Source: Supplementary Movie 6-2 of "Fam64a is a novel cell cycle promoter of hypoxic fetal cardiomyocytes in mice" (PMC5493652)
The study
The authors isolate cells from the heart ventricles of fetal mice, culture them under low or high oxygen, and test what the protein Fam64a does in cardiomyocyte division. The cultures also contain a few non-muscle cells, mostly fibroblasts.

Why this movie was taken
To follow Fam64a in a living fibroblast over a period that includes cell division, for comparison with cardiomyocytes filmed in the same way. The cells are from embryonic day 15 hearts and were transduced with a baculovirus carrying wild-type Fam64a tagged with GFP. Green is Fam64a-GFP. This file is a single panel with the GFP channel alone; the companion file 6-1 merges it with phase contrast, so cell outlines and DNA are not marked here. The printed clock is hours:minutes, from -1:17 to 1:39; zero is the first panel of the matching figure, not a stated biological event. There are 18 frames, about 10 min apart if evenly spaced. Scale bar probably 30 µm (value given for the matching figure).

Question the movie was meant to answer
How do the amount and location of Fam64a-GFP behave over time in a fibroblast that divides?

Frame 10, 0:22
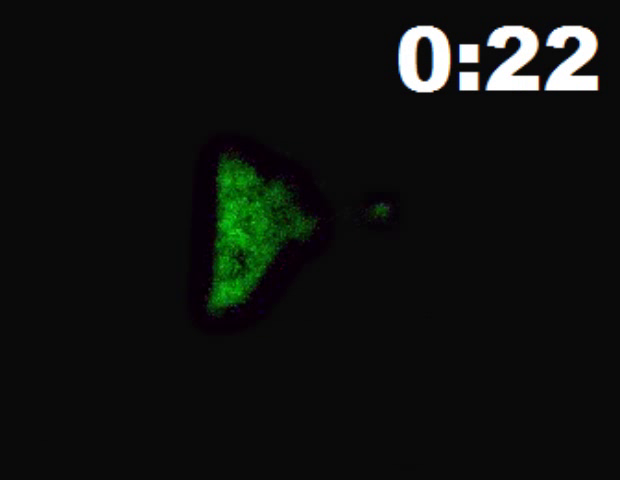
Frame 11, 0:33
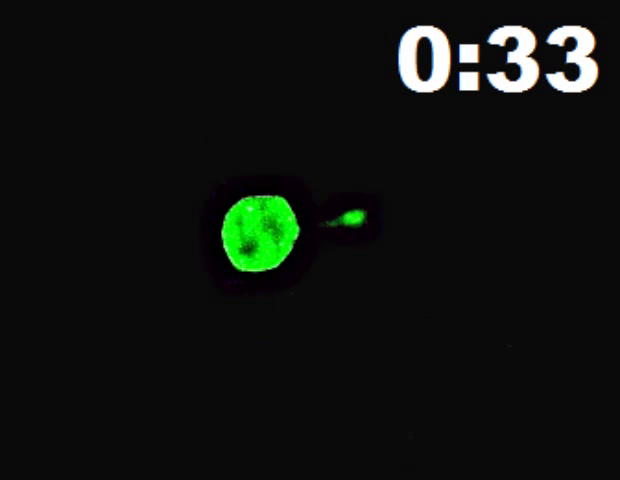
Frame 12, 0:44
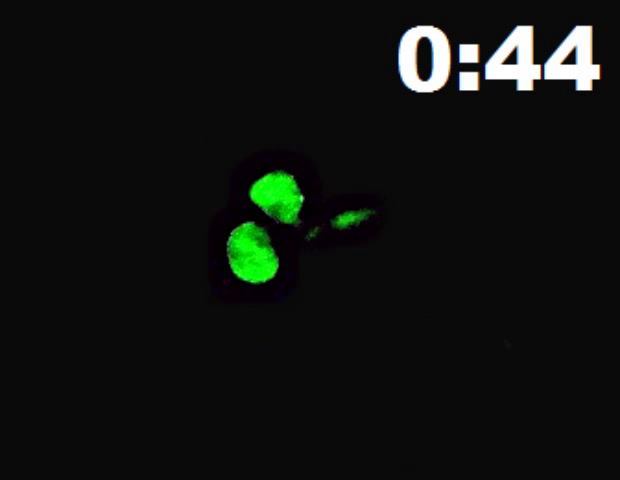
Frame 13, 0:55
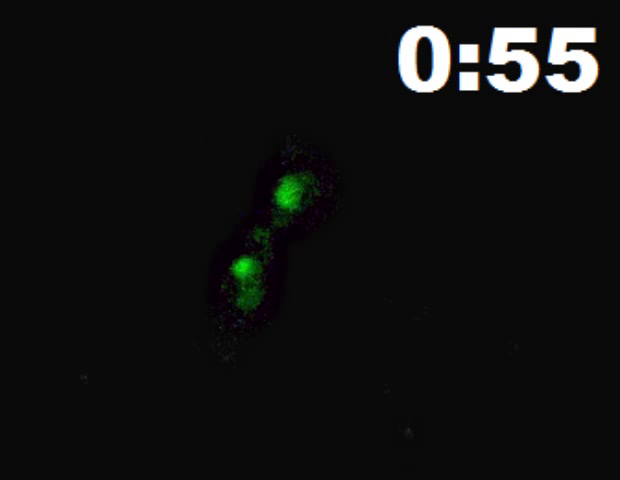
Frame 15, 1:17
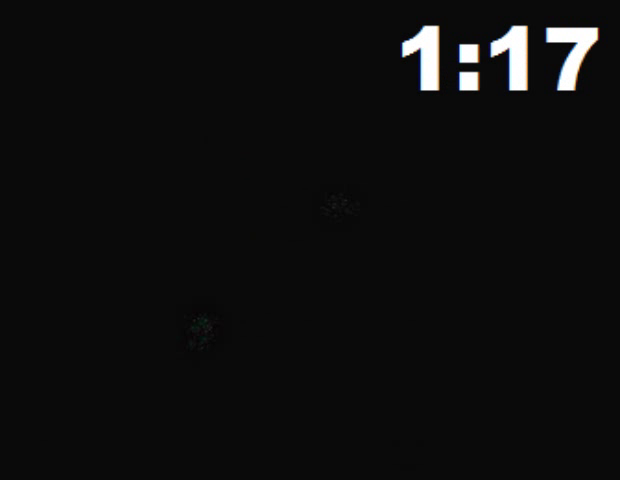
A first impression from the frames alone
Virus-supplied Fam64a survives cleavage at high level, then collapses in both daughters together within one 11-minute interval. Frames: both daughters are bright and near saturation at 0:44. At 0:55 only small cores stay bright, and by 1:17 almost nothing is left. Known: APC/C targets Fam64a in other cells (PMC9118685), and Cdh1 takes over from Cdc20 late in mitosis. Inference: the steep, synchronous start after the furrow has formed suits a late-mitotic (Cdh1-type) switch more than an anaphase-onset one. In the matching cardiomyocyte movie, as described in the notes, loss comes earlier, so the timing may differ by cell type or by dose. Saturation could hide an earlier partial loss.

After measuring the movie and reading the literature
Fam64a vanishes from both daughters after fibroblast division
In the one dividing mouse heart fibroblast filmed, virus-supplied Fam64a-GFP stays bright until the cell is pinching in two and then fades from both daughters together over about 20 to 30 minutes, as the authors already reported.

What cannot be tested comes first. The file has one fibroblast, no free-GFP control, no DNA marker and no block of proteolysis, so the cause of the loss and the choice between Cdh1 and Cdc20 are inferences.

The observation holds in 1 of 1 division and 2 of 2 daughters. Fam64a-GFP is dispersed at 0:22, and the cell is deeply furrowed at 0:44 with a summed signal 1.16-1.23 times that at 0:22. It then falls to 0.31 at 0:55, 0.10 at 1:06 and 0.008 at 1:17. The daughters keep 29% and 24% of their 0:44 signal at 0:55, and 10% and 8% at 1:06. 'Within one interval' is too strong: decline continues for about three.

The sums are rough. They rise 1.48-fold from 0:22 to 0:33 as the cell rounds, 24-31% of daughter pixels are saturated at 0:44, and dark halos show nonlinear processing. Spreading with a mild display floor costs 3% of the signal, but a harsh subtractive floor costs 68%, enough to imitate the 0:55 value. The compact, dim nuclei at 1:06 are harder to explain this way. Bleaching is minor: the nucleus loses 10% before dispersal.

Proteolysis at mitotic exit is the best reading, about 85%. The D-box mutant and Cdh1 knockdown support it in cardiomyocytes only, and not timed to mitosis.

It is not new. Figure 6b prints this very cell at these times, and its legend says the signal disappears on completion of mitosis, later than in cardiomyocytes. The text likens it to HeLa cells and discusses Cdh1 and Cdc20. Only decay numbers for one cell are left.

A by-product concerns the cardiomyocytes. In 1 of 2 (Movie 5), signal above a neighbour's level does not fall on leaving the nucleus and drops only at furrowing. In the other (Movie 4) it drops tenfold at 0:25, rises over threefold at 0:37, but never regains more than 38%. Figure 6c shows green around metaphase chromosomes that could be dispersed protein or background. So the published gap between cell types may be partly dilution. Against this stand Movie 4's net fall, saturation before dispersal in Movie 5, 0 of 2 cardiomyocytes furrowed at full signal, and the authors' 17 of 17 events. I put it at 0.3.

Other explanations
1. Loss already begun at anaphase onset through APC/C-Cdc20, hidden by saturation and 11-min sampling: about 30%. For: 24-31% saturated daughter pixels at 0:44, anaphase unmarked; the sum does fall from 1.48 at 0:33 to 1.23 at 0:44. Against: 0:44 still exceeds the 0:22 sum, though geometry differs.
2. Thinning or a display floor as daughters spread: about 10% as the main cause, likely as a contributor. For: the subtractive-floor test; Movie 4, where the sum drops tenfold on dispersal and then rises over threefold, shows that such an artefact happens in this kind of file. Against: the compact dim nuclei at 1:06.
3. Bleaching: under 2%. Nuclear sum falls only 10% over the 8 intervals before dispersal.
4. Genuine fibroblast/cardiomyocyte timing difference: likely in some size, 1 fibroblast against 2 cardiomyocytes seen here. For: 0 of 2 cardiomyocytes is furrowed with full signal; Movie 4 has about 19k left at 1:02 against 464k at 0:12; the authors report 17 of 17 earlier losses. Against its stated size: in 1 of 2 (Movie 5) the whole-cell excess over a neighbour does not fall when the protein leaves the nucleus (562,487 at frame 11; 595,199-743,861 at frames 12-15) and drops only at furrowing (285,757, then 148,990, then 72,957).

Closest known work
PMC5493652 (source; opened): same cell, same conclusion, same APC/C and Cdh1/Cdc20 argument. Left over: only decay numbers for 1 cell.
PMC9118685 (opened): restates, citing Zhao et al. 2008, that APC/C targets Fam64a each cell cycle; no timing in the passages read.
PMC5356563 (opened): CATS/FAM64A accumulates in S, G2 and G2/M; no live loss in the passages read.
PMC3158779 (opened): Ect2 degraded after mitosis by APC/C-Cdh1; same mechanism class, different protein.
Zhao et al. 2008 PNAS (not opened): known only through the source, as HeLa loss at mitotic exit, mainly Cdh1 in vivo.

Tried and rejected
Collapse within one interval: rejected; about three intervals.
Daughter asymmetry: none worth reporting (29% and 24%).
My first thinning test (97% retained): too lenient; stricter floors weaken it.
Side fragment as isolated cytoplasm: bright at 0:44, gone at 0:55, but a daughter has spread over the site, so resorption cannot be told from degradation.
Rebound of the lower daughter at 1:28 (11,232 against 3,918): about 2% of its 0:44 level; ignored.
Movie 4 frames 4-5 sums of 2.1 million: now inspected; they were the printed arrow and scale bar. Excluding white pixels gives 679,664 and 676,920, in line with neighbours.

